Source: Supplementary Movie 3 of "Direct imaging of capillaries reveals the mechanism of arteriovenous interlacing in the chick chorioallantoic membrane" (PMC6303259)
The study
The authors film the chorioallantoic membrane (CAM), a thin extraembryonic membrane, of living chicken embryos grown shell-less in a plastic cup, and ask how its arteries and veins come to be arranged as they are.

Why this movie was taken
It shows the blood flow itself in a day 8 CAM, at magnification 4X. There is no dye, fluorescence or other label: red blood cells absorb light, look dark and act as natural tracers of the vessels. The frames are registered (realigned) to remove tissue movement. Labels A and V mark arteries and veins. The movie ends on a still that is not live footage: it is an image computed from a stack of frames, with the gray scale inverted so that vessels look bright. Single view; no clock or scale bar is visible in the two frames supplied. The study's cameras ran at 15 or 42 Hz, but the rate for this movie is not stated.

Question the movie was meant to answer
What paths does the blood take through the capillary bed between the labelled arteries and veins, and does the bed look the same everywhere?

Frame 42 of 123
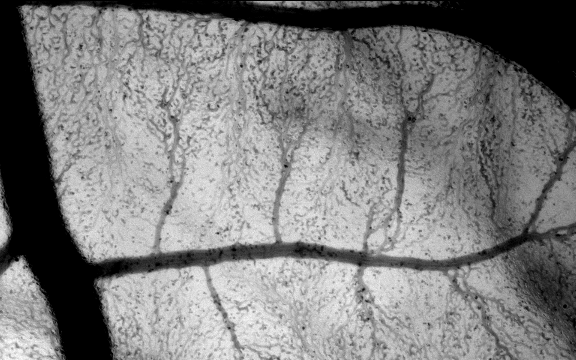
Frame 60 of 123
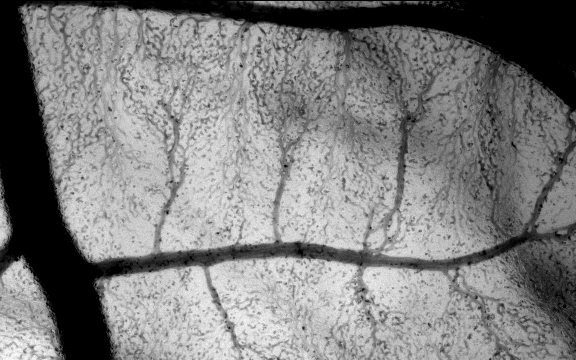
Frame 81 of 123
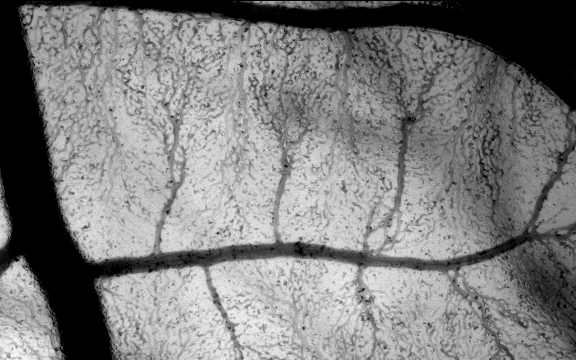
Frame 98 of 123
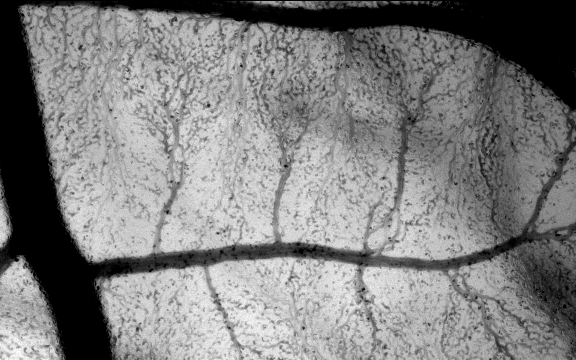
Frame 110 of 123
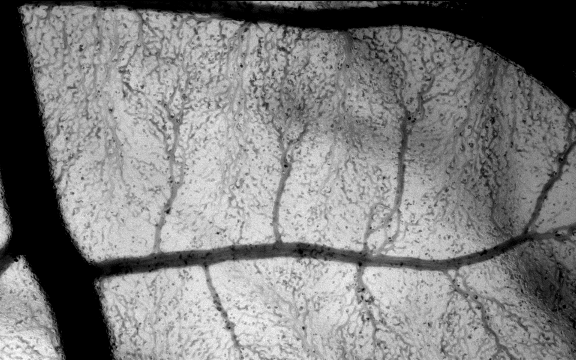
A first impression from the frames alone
A thin, intermittently filled capillary may tap the feeding artery directly. A short line of red cells appears to touch the feeding artery's wall at about the same place in several frames (clearest at 60, 79 and 98) and is absent or broken in others. If it opens into the artery, the barest ground is fed at arterial pressure by a route that skips the arterioles, distinct from the inlet near the fork and the oblique path at the third arteriole. Direction is not established in the spaced frames, and it could pass over or under the artery.

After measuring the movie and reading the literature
Thin capillary carries blood from feeding artery
The thin line of red cells touching the feeding artery is a real capillary carrying blood away from the artery's edge (1 capillary in 1 movie), and it is not alone, but whether it opens into the artery there could not be seen.

What could not be shown comes first. The link between this capillary and the artery's lumen was not resolved. Movement from the dense spot on the artery to the wall is not significant; correlation from spot to stem is borderline (0.26 against 0.23) but reverse lags are as large, and a point between them shows nothing. Outflow sites are no nearer dark spots than chance (p=0.51), although 48 spots leave that test little power. Depth and pressure cannot be tested here.

The thread itself is real. In the live frames (14-110) a narrow capillary leaves the artery's upper edge a short way left of the second arteriole. It appears in summary images, in the authors' final still and in consecutive frames. Cells occupy its stem in 79 of 97 frames, and none are found at two background points; gaps last one to three frames. The 'intermittent' look is spacing between cells.

Direction, left open by the first reader, is away from the artery, at about 2.5 pixels per frame and roughly double at two frames' lag. Asymmetry is 0.397, beyond all 500 shuffles (maximum 0.124), and the stretch nearest the wall passes too. So it does not drain into the artery.

It is not alone. Of 49 crossings found along this artery's edges, 38 point outward and 5 inward; shuffles give at most 24 outward, and reversed footage flips the result. That is a collective result: a stricter separate statistic leaves 8 outward, none inward and 41 unresolved at z=3, and shuffles reach 3.6. The claim covers this one artery in one embryo. It is enough to weaken the idea of a single special tap for the barest ground, but not to say that every capillary there opens into the artery.

The likeliest source, about 60%, is a vertical 'chimney' at the dense spot beside the stem. That spot is fixed and dark (22 against 50-60 nearby), and a spot lies at the matching place in six of six enlarged frames of Movie 4, the same field over 12 hours. The paper interprets such spots as upward flow and arrows them on large arteries. A mesh segment crossing the artery (20%) or an opening in the side wall (15%) remains possible.

In kind this belongs to the source paper. Figs 1-5 and 7 were opened; none counts direct outflows. Of the papers opened, PMC8669669 and PMC2911408 are further away; older CAM studies cited there were not available. A focus series or plasma tracer would settle the route.

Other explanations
(1) Supply by a mesh segment running over or under the artery, including from a neighbouring inlet: about 20%. For: mesh visibly overlies the artery. Against: the one straight transit path tried has no directed movement (0.012, shuffle maximum 0.162), and the lower-edge spot does not lead the stem. But over the artery even a real link can be invisible, so this absence is weak.
(2) In-plane opening through the side wall, the first reader's idea: about 15%. For: a funnel-like stem at the wall. Against: nothing decisive; no depth information.
(3) Drainage into the artery: about 2%; direction is the reverse.
(4) Noise, drift or chance alignment: under 2%; shuffles, occupancy and persistence in Movie 4.
(5) Temporal aliasing: unlikely, since the shift roughly doubles from lag 1 to lag 2.

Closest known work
PMC6303259 (opened, the nearest): same tissue and movie; chimneys on arteries, large ones included, supply the mesh. Left as new: only the measured direction of this one thread and the edge-crossing count. PMC8669669 (passages opened): CAM capillary mesh links to feeding or draining vessels through enlarged capillary areas; it follows venule formation, not direct taps in the passages read. PMC2911408 (passages opened): CAM intravascular pillars; a different question. The source's refs 11 and 13 on pre- and postcapillary CAM vessels were not found in the open set and not read.

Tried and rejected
Hotspot-to-wall kymograph: not significant. Hotspot-to-stem lagged correlation: borderline, and within noise when the reverse lags are seen. Outflow sites near hotspots: p=0.51, uninformative with 48 spots. Per-crossing significance: 41 of 49 unresolved. One background line gave 0.144, inside its shuffle range. Split of flow within the artery outline: 58% up in the upper half, 56% down in the lower half, too weak. Fraction of pixels 'moving': 95% even in shuffled frames, so dropped. Distance bands outward 81-95%, but without a direction shuffle, so not relied on. Automatic match of Movie 3 to Movie 4 peaked at the end of its scale range; matched by eye.

